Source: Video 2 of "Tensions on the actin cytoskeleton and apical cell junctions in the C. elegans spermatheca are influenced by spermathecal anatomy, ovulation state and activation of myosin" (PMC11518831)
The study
The authors use a femtosecond laser to cut actin fibres or apical cell junctions in the spermatheca of C. elegans hermaphrodites, the contractile tube where oocytes are fertilised. They follow what the cut structures do and test the role of contractility regulators by RNAi.

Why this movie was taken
It is one of two movies cited for the cutting of basal actin fibres. The animals express ACT-1::GFP (green), which labels actin; in the central spermathecal cells the fibres run around the tube. Single panel, one colour. The first frame appears to be before the cut. The paper tracked fibres for up to 30 s after ablation; the file has 31 frames, but no clock or scale bar is visible and the frame interval is not stated. The file has no caption, so the RNAi treatment and whether the spermatheca holds an embryo are not certain.

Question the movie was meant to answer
What happens to the actin fibres at and around the cut site, how far does anything move, and how does this change with time?

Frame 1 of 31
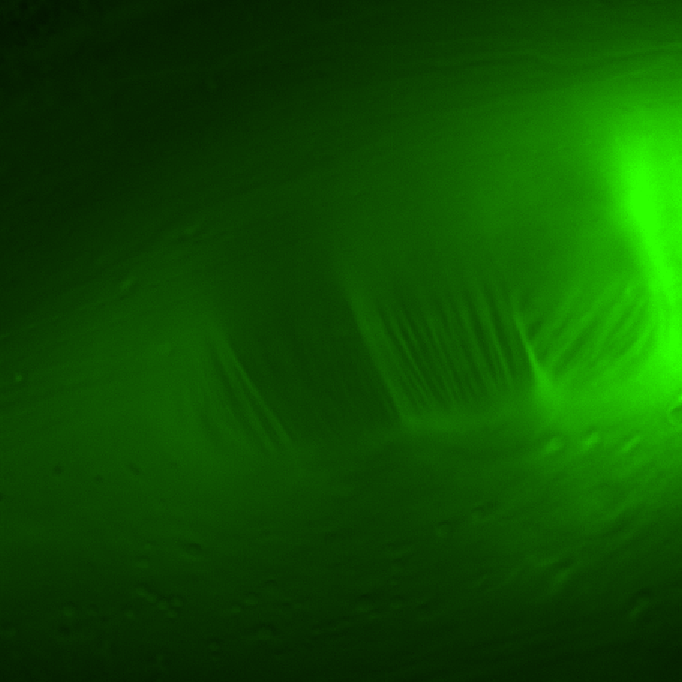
The spermatheca is a tube of myoepithelial cells that stretches around an incoming oocyte, holds it during fertilisation, then squeezes the embryo into the uterus. From other work, the force comes from non-muscle myosin in actin bundles that lie along each cell's long axis, around the tube, and the bundles mature from a loose mesh into parallel arrays when the first oocyte enters (PMC6473838). Stretch activates calcium and Rho signalling, which raise myosin activity (PMC7444582). How these bundles are anchored is less certain: integrins are expressed here, but the role of focal adhesions had not been studied when that work was reviewed (PMC6473838). Cutting a few bundles tests whether they carry tension: a loaded fibre should spring back from the cut, while the distance and slowing of its recoil reflect tension, drag and its links to neighbours.

The network here appears intact. ACT-1::GFP marks a row of nearly straight, parallel bundles in a central cell, with no gap or curled ends, so this spermatheca has probably already taken in at least one oocyte. A brighter actin line, probably a cell border, separates them from a neighbouring cell whose bundles run at a steep angle to the first set, so each cell aligns its own array. Other fibres lie further along the tube, and the very bright actin-rich region at the opposite end is probably a constricted neck or valve, though which one is unclear. The straight fibres fit a taut, perhaps distended wall, but only recoil can show tension; embryo occupancy remains uncertain.

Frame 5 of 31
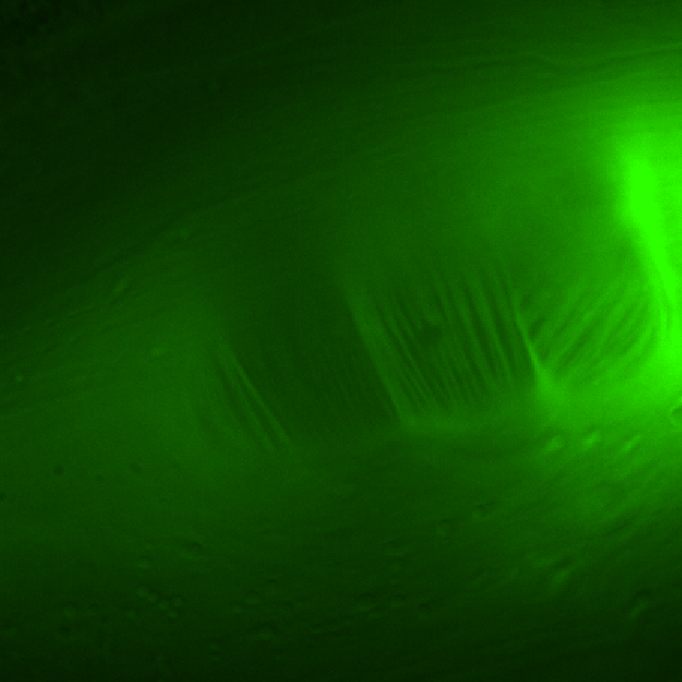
The laser has severed two or three basal bundles in the central cell, and the array starts to open around the cut. The bundles are continuous through frame 2; by frame 3 ACT-1::GFP is interrupted over a patch about two bundle spacings long along the fibres and nearly three spacings across. The largest opening therefore falls within one frame interval. Between frames 3 and 5 the patch darkens and its edge spreads a little, while its length along the fibres grows by only about 5%, close to measurement error.

The flanking bundles answer at once: those on the side away from the bright border shift off the cut by roughly a tenth of a spacing, those on the border side by a little less, and the first intact-looking bundles beside the patch dim where they pass it. The cut segments otherwise stay in register. A small, fast parting fits release of tension held back by links to neighbours or by attachments along the bundles, which is a guess. Because the laser also destroys or bleaches actin directly, much of the first gap need not be recoil.

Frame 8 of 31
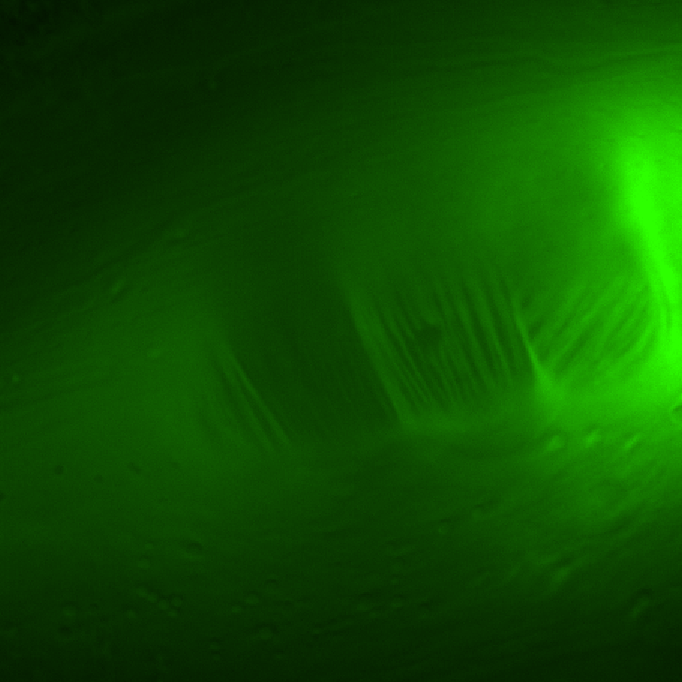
The cut array keeps opening slowly after the first break. From frame 5 to frame 8 the ACT-1::GFP gap lengthens along the fibres by about a tenth, to roughly two and a half bundle spacings, and its area grows by about a quarter. The edge recedes mostly on one side, along the fibres, so the cut segments shorten unequally. The bundles on the flank away from the bright border drift further aside, by roughly a fifth of a spacing in all.

A fast break followed by slower opening is what viscoelastic recoil looks like: in cultured cells, severed stress fibres retract with a slowing time course set by elasticity and drag (PMC4559901). That is the likeliest reading here, but actin being lost from the damaged ends would also move the edge, and plain bundles carry no marks to tell sliding from disassembly.

No new bundles bridge the gap, and actin does not gather at its rim. Some other wounded cells build a contractile actomyosin rim, usually over tens of seconds to minutes, so this interval may be too short. The wall shows no obvious contraction, so the cut has not visibly triggered a tissue-wide squeeze.

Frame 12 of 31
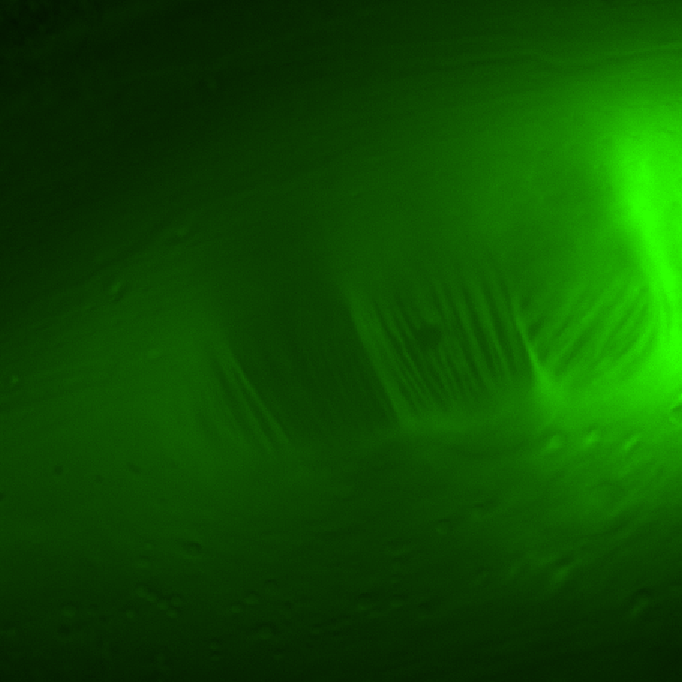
The cut bundles continue to part, but the array's sideways shift comes to rest. Between frames 8 and 12 the ACT-1::GFP gap lengthens by nearly another tenth, to about two and three-quarter bundle spacings, a quarter longer than when it first appeared. The bundles on the flank away from the border reach a displacement of about a quarter of a spacing by frame 9 and then hold it; the border-side flank has moved only about a tenth. The central cell has thus spread slightly along the tube, by about 2% of its imaged width, as expected if the cut removed some local restraint.

The damage also reaches beyond the main hole. A bundle on that flank, still in place, becomes kinked and dimmer where it passes the gap, perhaps partly cut by the laser or strained as its neighbours moved.

The cell keeps its remaining bundles and overall signal, which argues against a large rupture, although a small, quickly resealed membrane breach would not show. Free actin monomers normally diffuse within seconds, so the dark centre probably reflects filaments that are missing or bleached and not yet rebuilt or exchanged. The unknown frame interval prevents a turnover estimate.

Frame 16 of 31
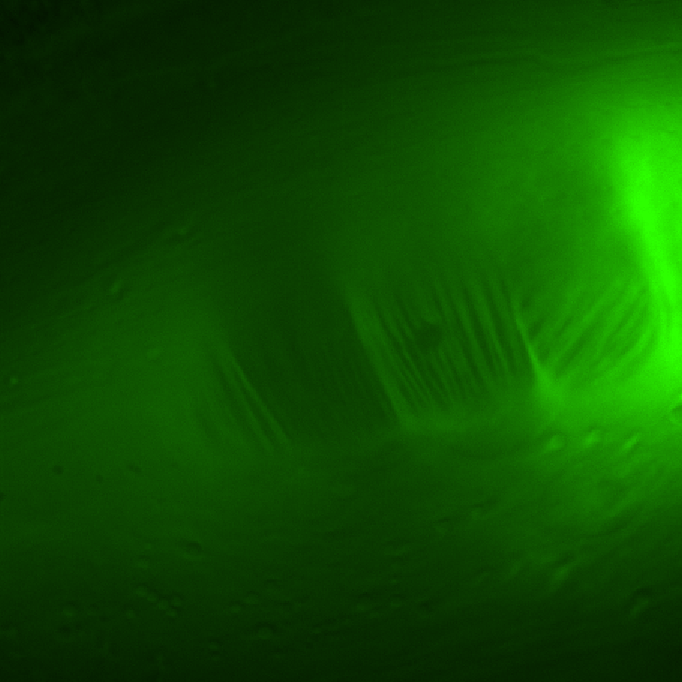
The opening slows as the cut array approaches a new balance. From frame 12 to frame 16 the ACT-1::GFP gap lengthens by only about a ninth of a bundle spacing, little more than measurement error, and the flanking bundles keep their new positions. The dimmed, kinked bundle beside the gap stays kinked but does not part completely.

The deceleration bears on what moves the cut ends. If myosin were reeling in freely sliding segments, the ends should keep creeping apart at a steady pace; instead the rate has fallen well below that of frames 5 to 12. An elastic recoil that runs down against drag, or against links along the bundles, explains this more simply, though low myosin activity would also limit any active shortening. The RNAi treatment is unknown, so the movie cannot choose between them. Actin has not visibly refilled the gap, so any reassembly is too slow or too sparse to detect here. The wall shows no delayed contraction after wounding.

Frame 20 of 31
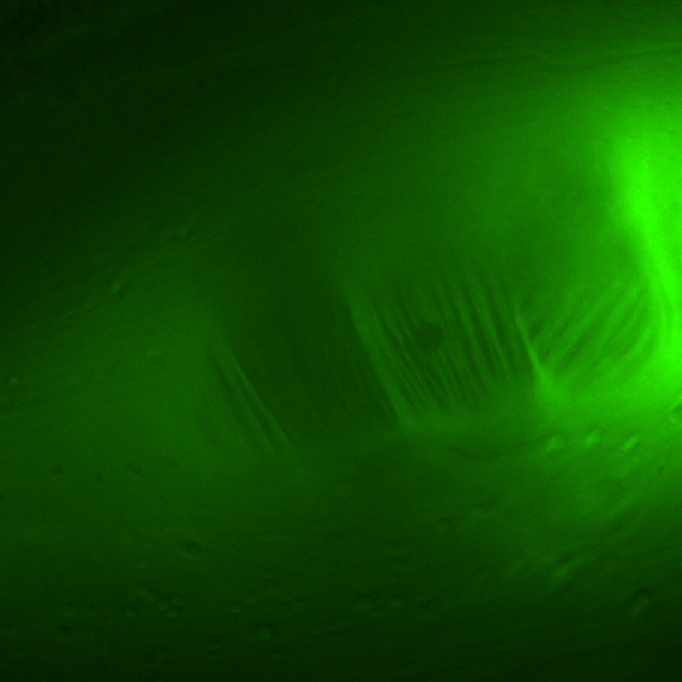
The cut bundles still creep apart, but barely. From frame 16 to frame 20 the ACT-1::GFP gap gains about another tenth of a bundle spacing in length, reaching about three spacings, while the flanking bundles stay where they were. It neither refills nor gains a rim of actin.

So slow an advance can be read in two ways. It may be the tail of the mechanical recoil, or slow loss of subunits from the filament ends the cut exposed. The slowing with time limits the second: ends that were losing actin quickly would keep lengthening the gap at a steady rate. The ends are therefore probably protected by capping and crosslinking proteins, or lose actin only slowly.

The neighbouring bundles do not snap in turn, apart from the one already kinked and dimmed beside the gap, which loses a little more contrast. Any load passed to the others stays within what they and their anchors can bear.

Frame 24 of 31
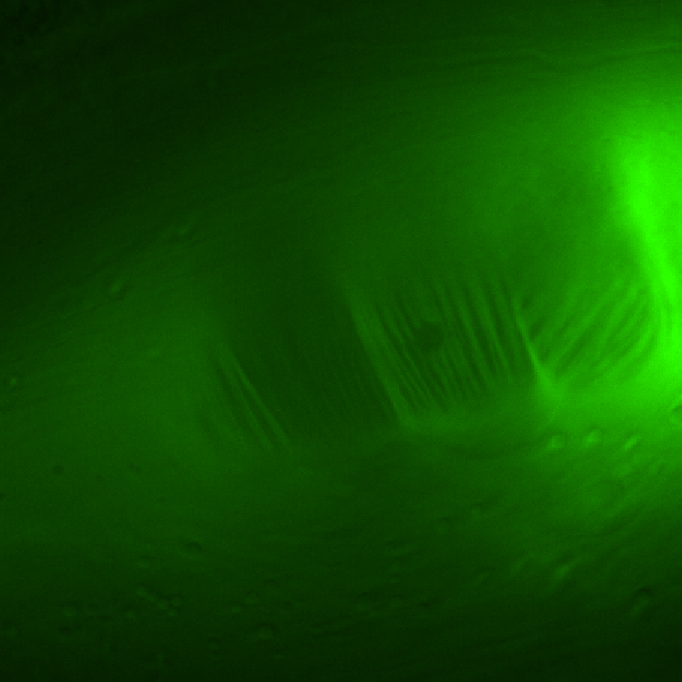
The cut bundles finish the last of their slow opening. From frame 20 to frame 24 the ACT-1::GFP gap lengthens by about another tenth of a bundle spacing, and the intact bundles, cell border and neighbouring oblique array keep their arrangement.

The changing shape of the gap hints at how the ends moved. At frame 3 it was shorter along the fibres than across them; now it is about as long as it is wide, a rounded hole roughly three spacings in each direction. Length has grown by about 40% and width by about 15 to 20%, so the extra opening is mainly along the bundles' own axis, as recoil predicts. The added length is only about one bundle spacing in total, shared unequally by the two ends. The initial patch therefore still makes up most of the gap, and the movie cannot say how much of it was actin that the laser destroyed or bleached. The slower widening across the fibres reflects both the small parting of the neighbours and loss of signal from bundles at the rim.

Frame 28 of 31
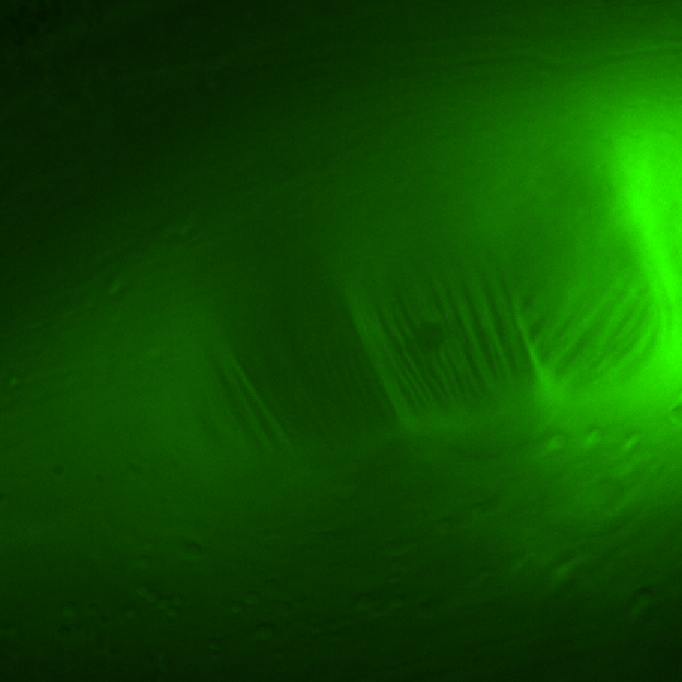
The cut bundles have come to rest: from frame 24 to frame 28 the ACT-1::GFP gap changes by less than measurement error and does not refill, and slight changes in bundle sharpness come and go, as small focus shifts would produce.

The layout of the cells helps explain which parts moved and which did not. The cut bundles run nearly parallel to the bright border with the oblique-fibred cell, so losing their pull would be expected to move that border little, and it has shifted outward by less than half a bundle spacing since the cut. Most of the cut segments' length stays in register with the array, and, apart from the kinked one, the flanking bundles stay straight after stepping slightly aside. This fits bundles held along their length by crosslinks or basal attachments, so that only the part near the cut recoils, but low tension would leave much the same picture. The far ends of the bundles, where unanchored fibres would pull on the cell edges, are too blurred to judge.

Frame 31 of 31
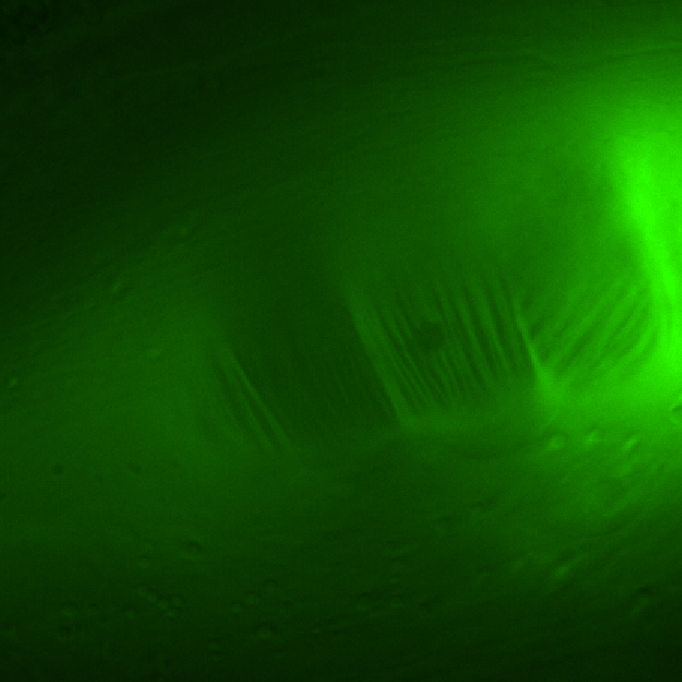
The cut bundles end the movie at rest: between frames 28 and 31 the ACT-1::GFP gap keeps its length, with no closing, new fibres or actin-rich rim. The flanking bundles and the neighbouring cell's oblique array stay put.

Over the whole recording, the response is an abrupt local break by frame 3, a slower opening that is half complete by about frame 10, and a plateau from about frame 24. The gap lengthens from about two to just over three bundle spacings, its area roughly doubles, and the neighbours part by about a third of a spacing. That fast-then-slowing course fits viscoelastic recoil of loaded bundles, as in severed stress fibres of cultured cells (PMC4559901), although slow loss of actin at the rim could contribute. The recoil stays short, so probably crosslinks or attachments along each bundle keep most of its length in place; weak contractility would also keep it short. Telling these apart would need known RNAi conditions, a time scale, and marks along a bundle to show whether its cut end slides or disassembles.

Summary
The spermatheca is a contractile tube of myoepithelial cells. From other work, non-muscle myosin pulls on actin bundles that run around the tube and mature when the first oocyte enters (PMC6473838); how they are anchored basally is less certain. In frames 1–2, ACT-1::GFP marks an uncut array of nearly straight, parallel bundles in a central cell, beside a bright, probable cell border and a neighbour with an oblique array. By frame 3 the laser has broken two or three bundles, leaving a gap about two bundle spacings long and nearly three wide. The gap then opens slowly, fastest up to about frame 12, and reaches a rounded plateau just over three spacings across from about frame 24; its area roughly doubles. The flanking bundles step aside by about a quarter of a spacing on one side and a tenth on the other, and one of them becomes kinked and dimmer. The gap does not refill or gain an actin rim, and the wall does not contract. The likeliest reading is a short viscoelastic recoil limited by crosslinks or attachments along each bundle, but low starting tension or slow loss of actin at the rim could also contribute. Elapsed seconds are unknown.

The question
The movie answers this in part. The cut ends part abruptly by frame 3 and then separate further: the gap lengthens along the fibres by about 40%, or one bundle spacing, and half of this is done by about frame 10. It widens across the fibres by about 20%. The retreat is larger at one end of the gap than the other. Nearby bundles move by at most about a quarter of a spacing, nearly all by frame 9, and the cell spreads by about 2% along the tube. Movement before frame 3 cannot be separated from actin the laser destroyed or bleached, and the later growth of the gap cannot be split between sliding and disassembly. Without a scale bar or clock, neither micrometres nor speed can be given. The paper's other basal-fibre movie shows a gap that also enlarges slowly and modestly, whereas in the two movies of what look like apical junctions the cut ends spring far apart, so this basal response is small. Without known RNAi treatment and embryo occupancy, it cannot be assigned to contractility, anchorage or low tension.

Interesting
First, ACT-1::GFP does not refill the gap through frame 31, although free actin normally diffuses within seconds. The bundles may exchange subunits slowly, or the laser may have removed their scaffold. I am confident of the persistence, not the cause; bleaching a matching spot at low power and comparing recovery would separate them.

Second, the flanking bundles part unequally, more on the side away from the bright border. The cell may be stiffer or better braced beside that border, or the laser may have damaged the other flank as well, since a bundle there kinks and dims. I am confident of the asymmetry, not the cause; cuts at different distances from the border would test it.

Third, the bundles change angle abruptly at the bright border, so orientation seems set cell by cell, perhaps by cell shape or by stress near the constricted region. The angle change is clear, its cause a guess. Imaging the same cells before and after oocyte entry, with a junction marker, would test it.

